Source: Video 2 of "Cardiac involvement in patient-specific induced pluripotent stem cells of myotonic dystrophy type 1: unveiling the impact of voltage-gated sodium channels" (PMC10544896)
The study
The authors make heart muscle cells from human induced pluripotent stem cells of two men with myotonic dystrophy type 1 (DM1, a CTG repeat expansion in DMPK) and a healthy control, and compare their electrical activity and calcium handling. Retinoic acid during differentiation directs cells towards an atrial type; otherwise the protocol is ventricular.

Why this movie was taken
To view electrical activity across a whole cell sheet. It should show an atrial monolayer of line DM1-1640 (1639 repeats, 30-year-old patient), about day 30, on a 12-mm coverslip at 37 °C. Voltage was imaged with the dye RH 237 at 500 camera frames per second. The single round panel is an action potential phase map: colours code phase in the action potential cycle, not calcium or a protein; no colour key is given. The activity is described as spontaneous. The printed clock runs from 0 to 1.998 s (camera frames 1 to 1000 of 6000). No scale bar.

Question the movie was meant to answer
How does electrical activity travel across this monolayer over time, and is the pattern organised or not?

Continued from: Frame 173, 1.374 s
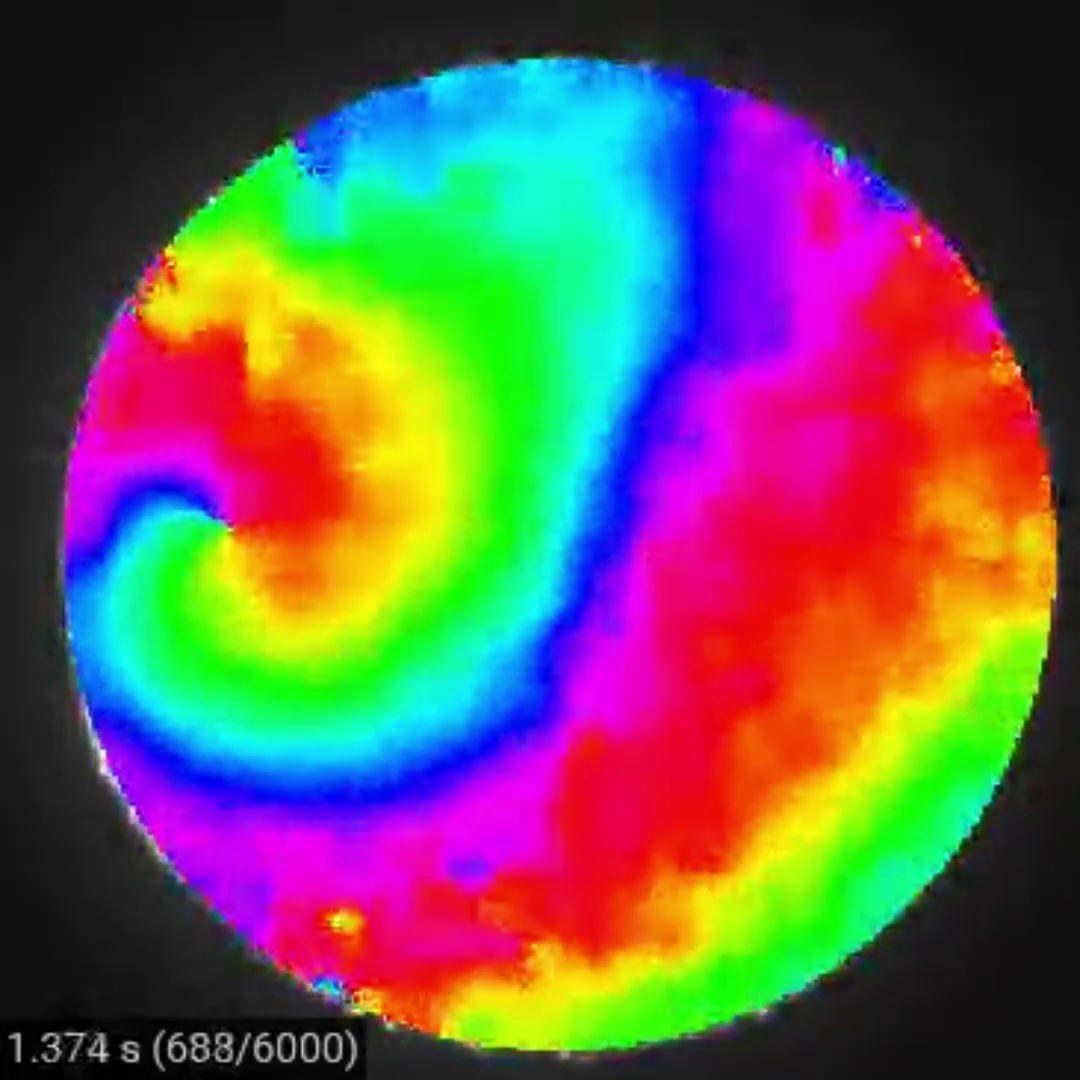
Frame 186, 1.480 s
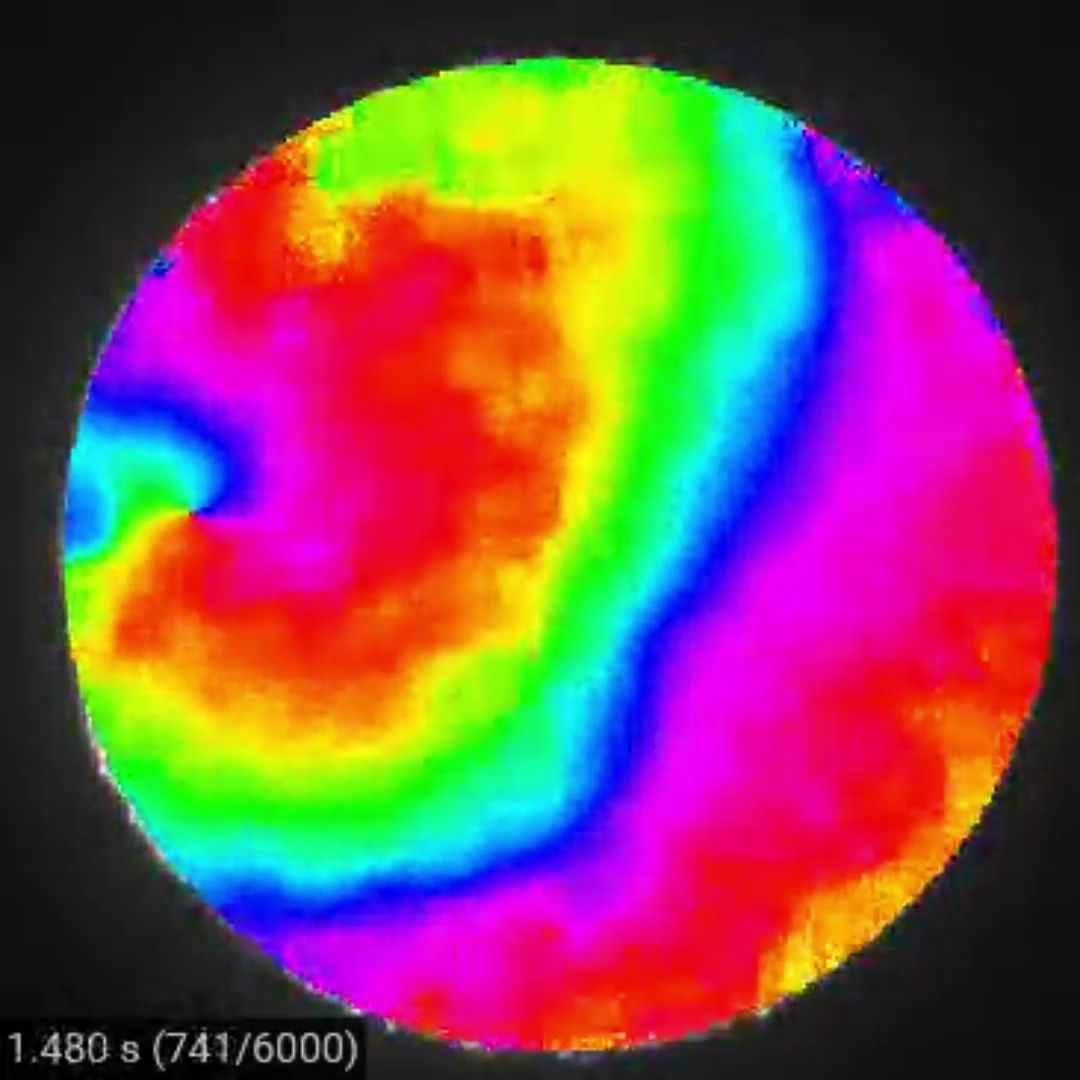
The spiral wave has now completed a third full turn through the pocket, with about 0.41–0.42 s between successive waves, so re-entry persists without a new trigger appearing. The front's attachment to the tip swings slightly less than a quarter turn clockwise and already bows from the pocket toward the interior. The pocket arm moves at about 1 cm/s on the 12-mm assumption and is not blocked; recovering cells now separate it from the detached wave.

Right at the margin, beside the pocket, a strip of cells about 1 mm long reaches an early phase with the front and then stops advancing while its neighbours move on. It lies within the stretch of margin that led the sheet at the start. The cells may have been excited late, or their signal may not be following an action potential at all.

The tip lies slightly closer to that margin than in earlier circuits, by a tenth or two of a millimetre. This fits a small orbit around the core with perhaps a slow drift.

The detached wave covers about 1.5 cm/s beyond the pocket and 1.3 cm/s on the opposite side, but only about 1.1 cm/s in the centre, which leaves a dent in the front there. This again points to local tissue slowing. At the far margin, the last wave's recovering tail has shrunk to a small patch.

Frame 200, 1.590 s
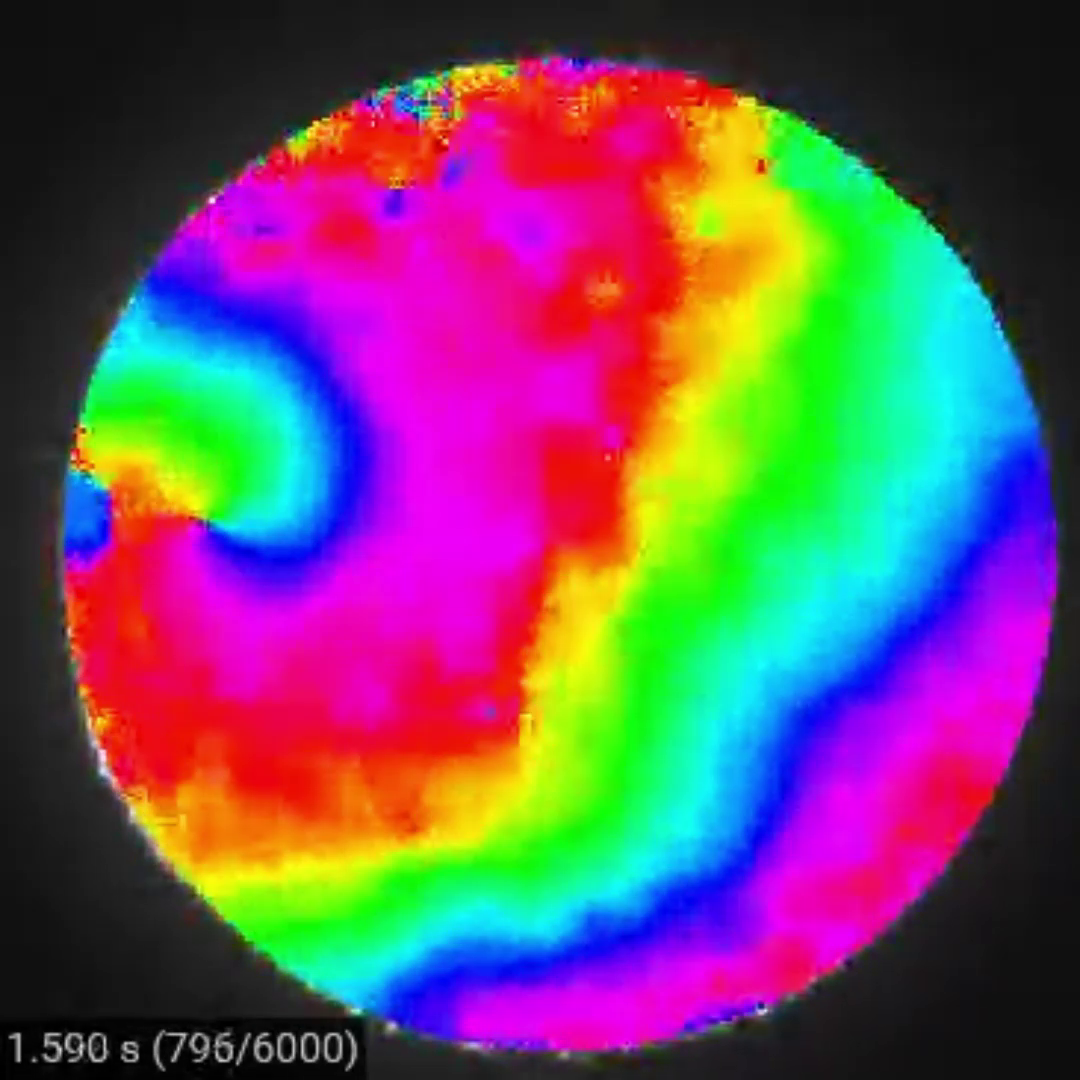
The spiral wave has begun its fourth circuit, breaking out of the pocket about 0.43 s after the last breakout. The front's attachment swings roughly a quarter turn clockwise around a tip that hardly moves. The arc advances at about 1.3 cm/s on the 12-mm assumption, without stalling.

The small marginal group beside the pocket holds its earlier phase while its neighbours progress towards late recovery. This weakens my reading that these cells were simply excited last. Either they are not completing an action potential, as poorly coupled or blocked cells might, or too little voltage change is recorded there for a true phase. Their phase is steady rather than speckled, unlike the noisy patch at another margin, so noise alone does not explain it. They launch no visible wave.

The detached wave exceeds 2 cm/s beyond the pocket and runs out at the margin. Its centre catches up at about 2 cm/s, while the lower stretch crawls near 1.1 cm/s. The previous tail has cleared, probably leaving excitable cells ahead.

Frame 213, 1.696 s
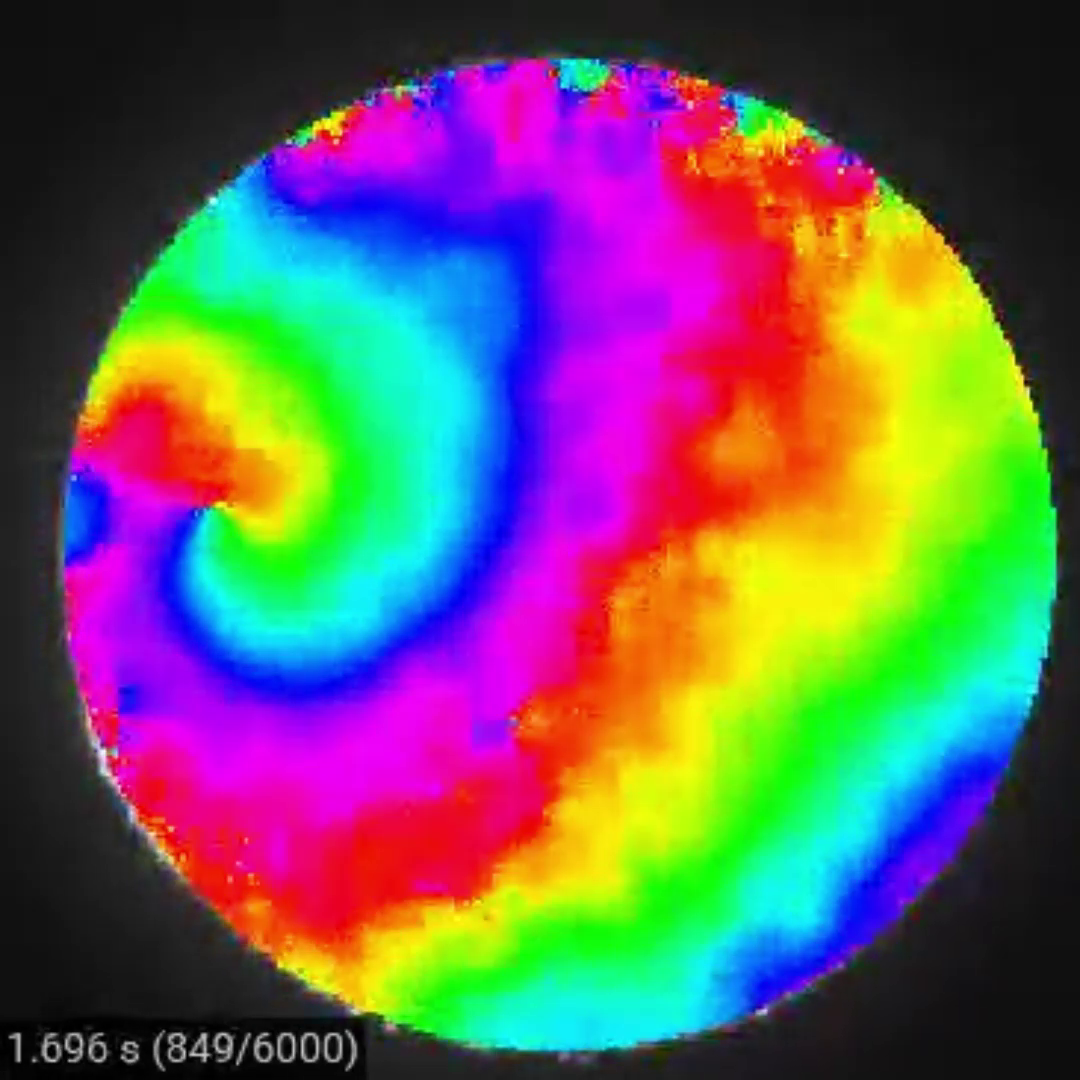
The spiral wave carries its fourth circuit round to the opposite side of the pivot, matching its 1.272 s state about 0.42 s later, so the rhythm holds. The front's attachment swings roughly a quarter turn clockwise, and the tip shifts only about 0.25 mm. On the 12-mm assumption, the inner front speeds up to about 1.8 cm/s toward the centre, and its active band widens.

The front again bulges into a corner beyond the pocket. A few cells there had shown an advanced but unsteady phase before the front reached them, and then merged with it. They launch no wave, so early activation and weak signal both remain possible.

The marginal group beside the pocket still holds its phase as its neighbours move into late recovery, now for over 200 ms, making simple late excitation unlikely.

The detached wave straightens at about 2 cm/s, with only a thin strip of far margin left to excite.

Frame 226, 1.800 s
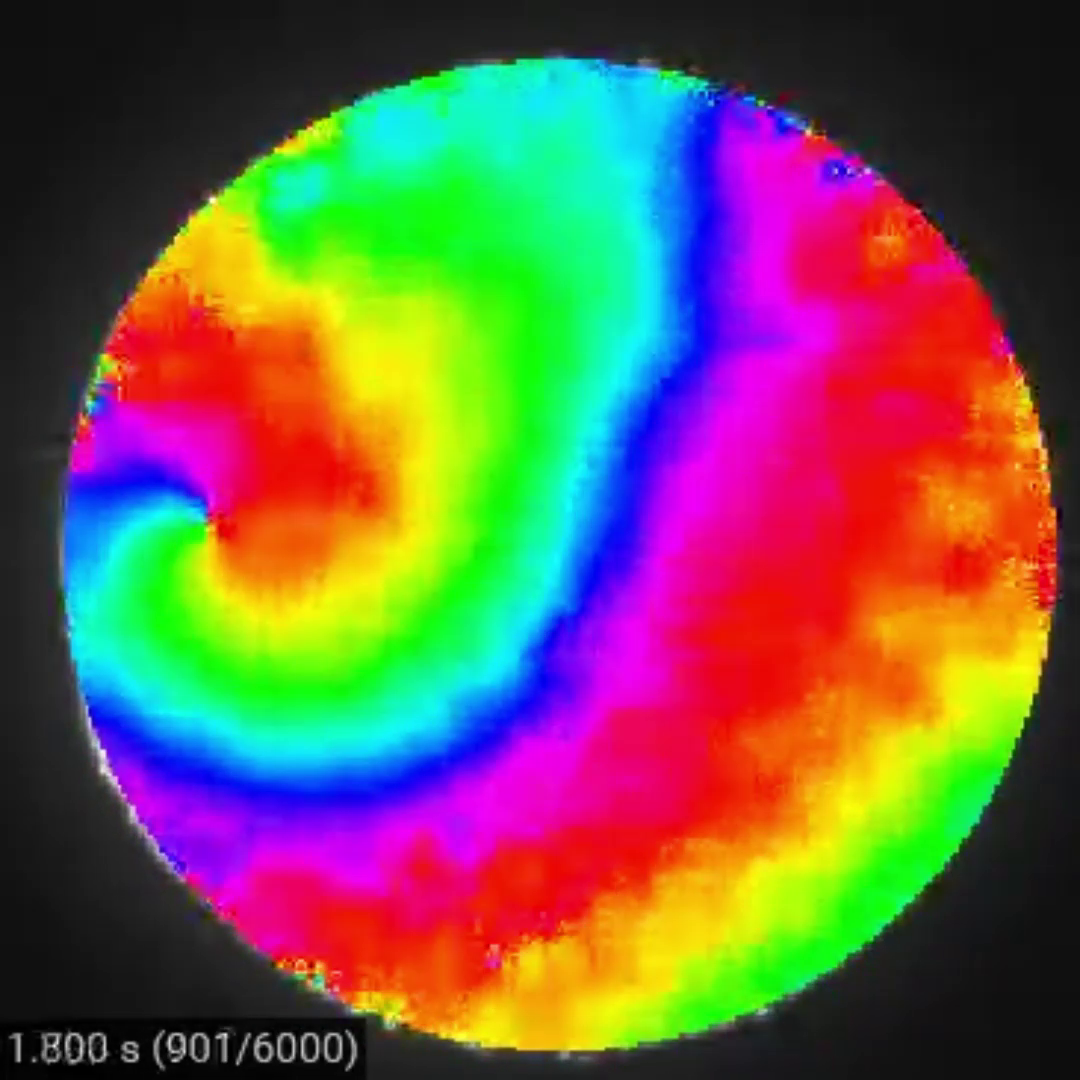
The spiral wave is splitting at the margin nearest its pivot again, nearing the end of a fourth turn. It matches its 1.374 s state about 0.43 s later, so the pace holds. The attachment swings almost a quarter turn clockwise around a tip that shifts by only about 0.25 mm. A short arm now faces the pocket, while the longer front travels outward as the next detached wave.

On the 12-mm assumption, the front covers about 2 cm/s beyond the pocket, reaching the margin there, but only 1.1–1.3 cm/s at the centre and on the opposite side. The bend between them returns for a fourth time, again favouring a fixed tissue difference. The preceding wave dies at the far margin.

The lagging marginal group merges with the arriving front. Its phase hardly changes, so the cells may have fired with their neighbours or may simply match the passing wave; whether they now recover in step should help decide.

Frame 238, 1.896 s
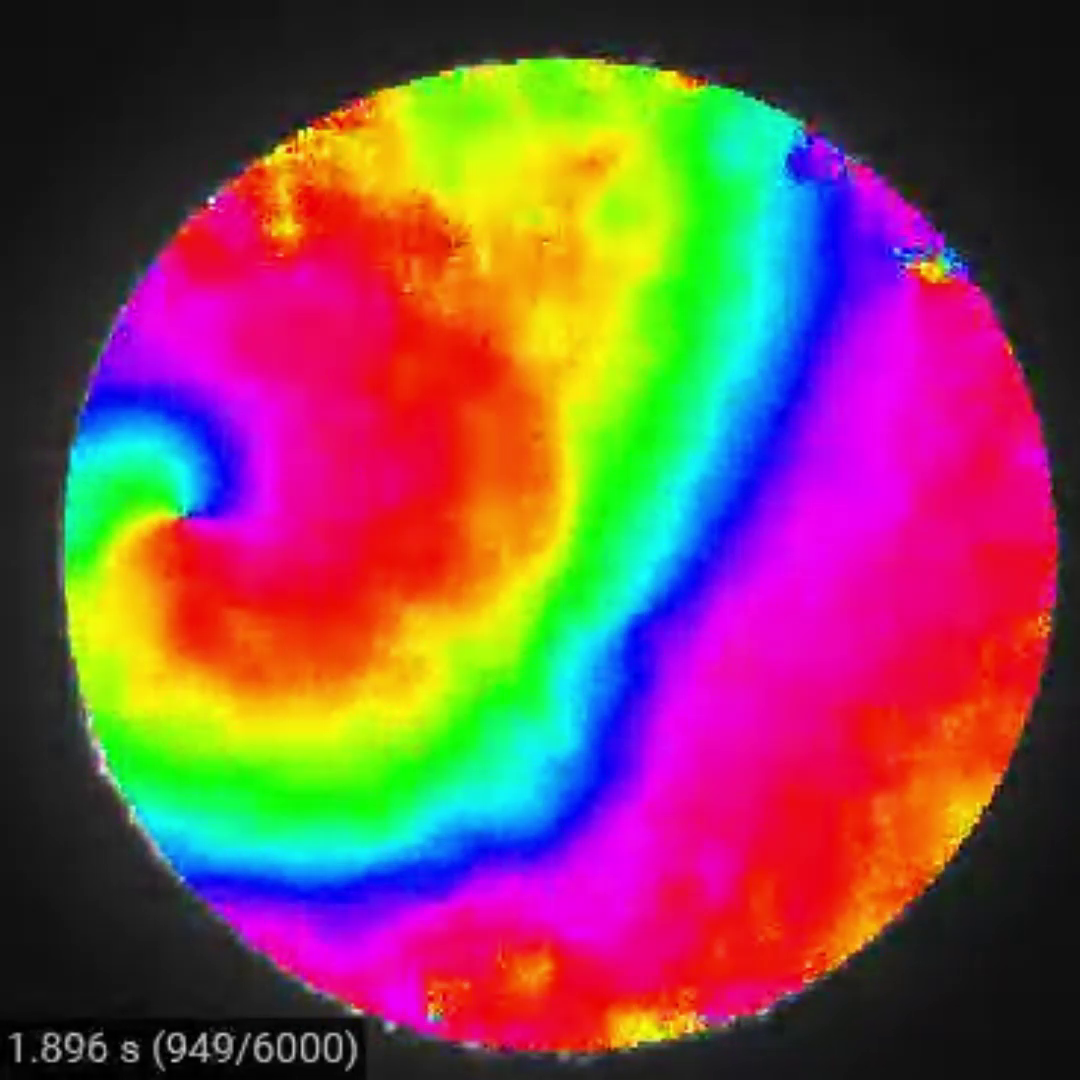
The spiral wave has now completed a fourth full turn through the pocket, matching its 1.480 s state about 0.42 s later. The front's attachment swings just over a quarter turn clockwise and begins to bow from the pocket into the interior. The pocket arm moves at about 1 cm/s on the 12-mm assumption without stalling. The tip shifts about 0.3 mm toward the margin. It also lies closer to the margin than at this stage last turn, so a slow drift in that direction seems to be added to its small orbit.

The detached wave again slows to 1–1.2 cm/s and dents below the centre, against roughly 1.5 cm/s beyond the pocket and 1.3 cm/s on the opposite side, consistent with lasting local tissue differences. At the far margin, the last recovery tail is nearly gone.

The marginal cells beside the pocket now advance in phase only slightly behind their neighbours. They may have fired with this wave, which would argue against lasting failure to conduct. But they never passed through the recovery phases in between, so the map records a skipped cycle there, real or false.

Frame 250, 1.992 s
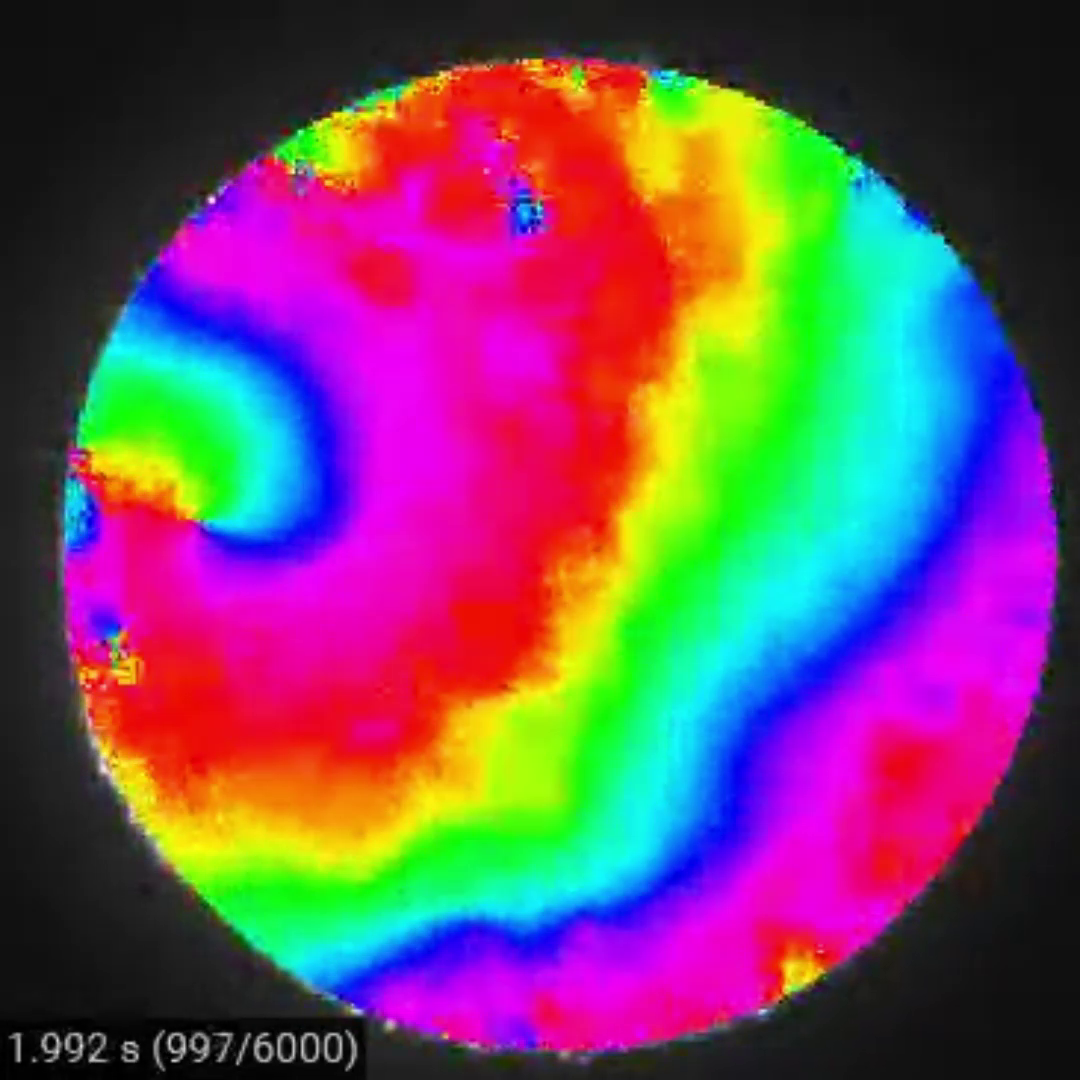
The spiral wave has begun its fifth circuit, breaking out of the pocket about 0.43 s after the last breakout. The front's attachment swings almost a quarter turn clockwise, the tip moves back inward by about 0.1–0.2 mm, and the arc advances at about 1.2 cm/s on the 12-mm assumption. The detached wave exceeds 2 cm/s beyond the pocket and runs out at the margin; its centre catches up at about 2 cm/s, while the lower stretch travels at about 1.2 cm/s.

The marginal group beside the pocket falls out of step again, its phase slipping backwards as its neighbours recover. An action potential cycle cannot run backwards, so the phase there is now unreliable, probably because little voltage change is recorded. That may reflect weak dye signal or cells that barely fire; the map cannot separate them.

Overall, activity is abnormal but organised: one stable spiral sustains itself without a visible pacemaker, at about 2.3–2.5 turns per second after a first, shorter cycle of 0.33 s. How it started, and whether DM1 contributes, the movie cannot show.

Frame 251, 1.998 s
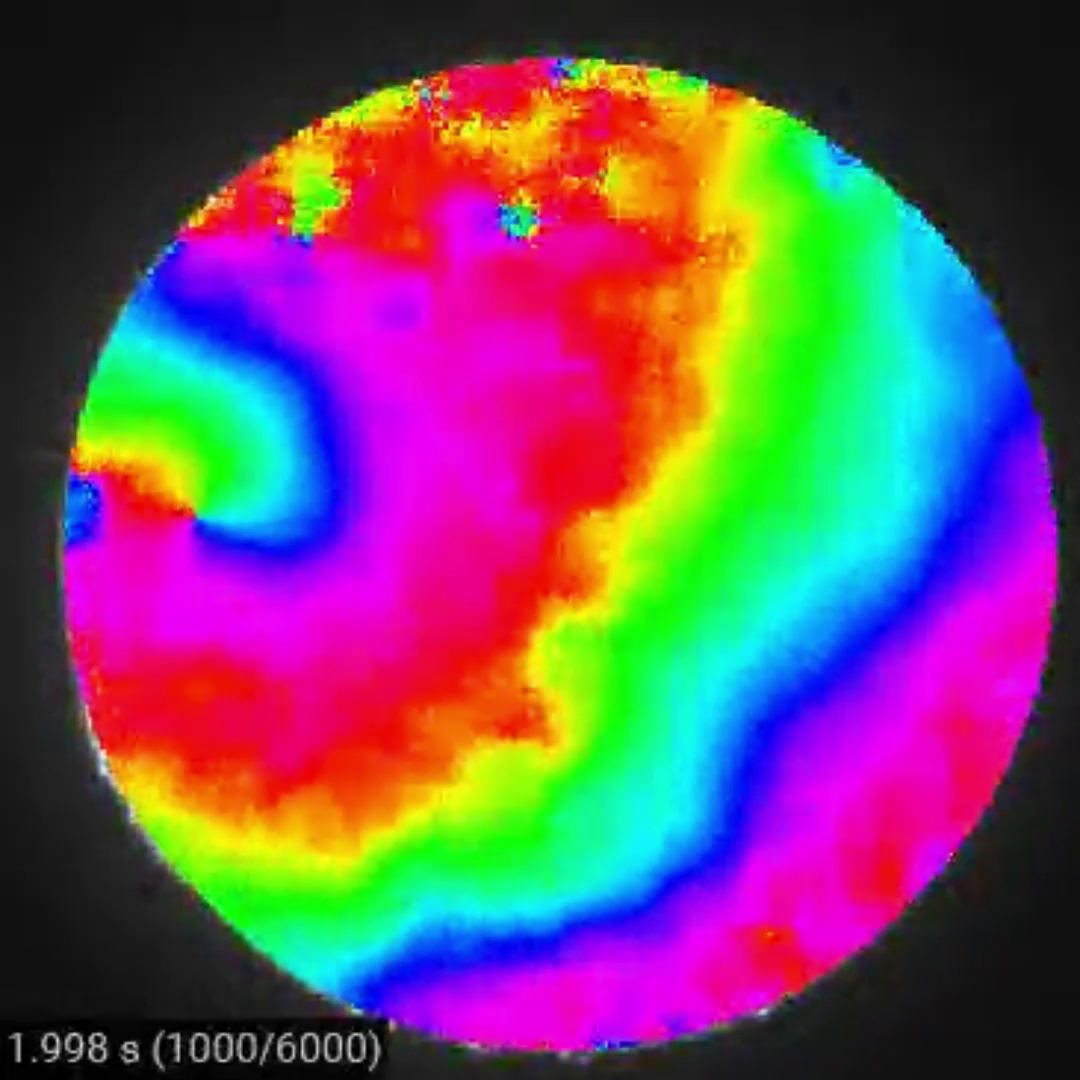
The spiral wave is unchanged in any meaningful way: only 6 ms have passed, about 1/70 of a circuit, so it should turn only about 5° and its fronts advance about 0.1 mm. The tip stays within about 0.15 mm of its last position, the arc still bows from the pocket, and the detached wave remains continuous, with front shifts too small and mixed to give a speed.

Larger changes appear in tissue late in its cycle and along the recovery tail, parts of which jump by about 0.5 mm, or some 8 cm/s, far faster than any wave here. Voltage probably changes little at these phases, so noise can easily alter the calculated phase. Likewise, one speckled patch at the margin now matches its neighbours while the group beside the pocket stays out of step, so marginal phases need caution.

The clip therefore ends with re-entry intact, just over four turns after the front first entered the pocket at 168 ms and nearly five after the opening frames; whether it later persists or stops is not shown.

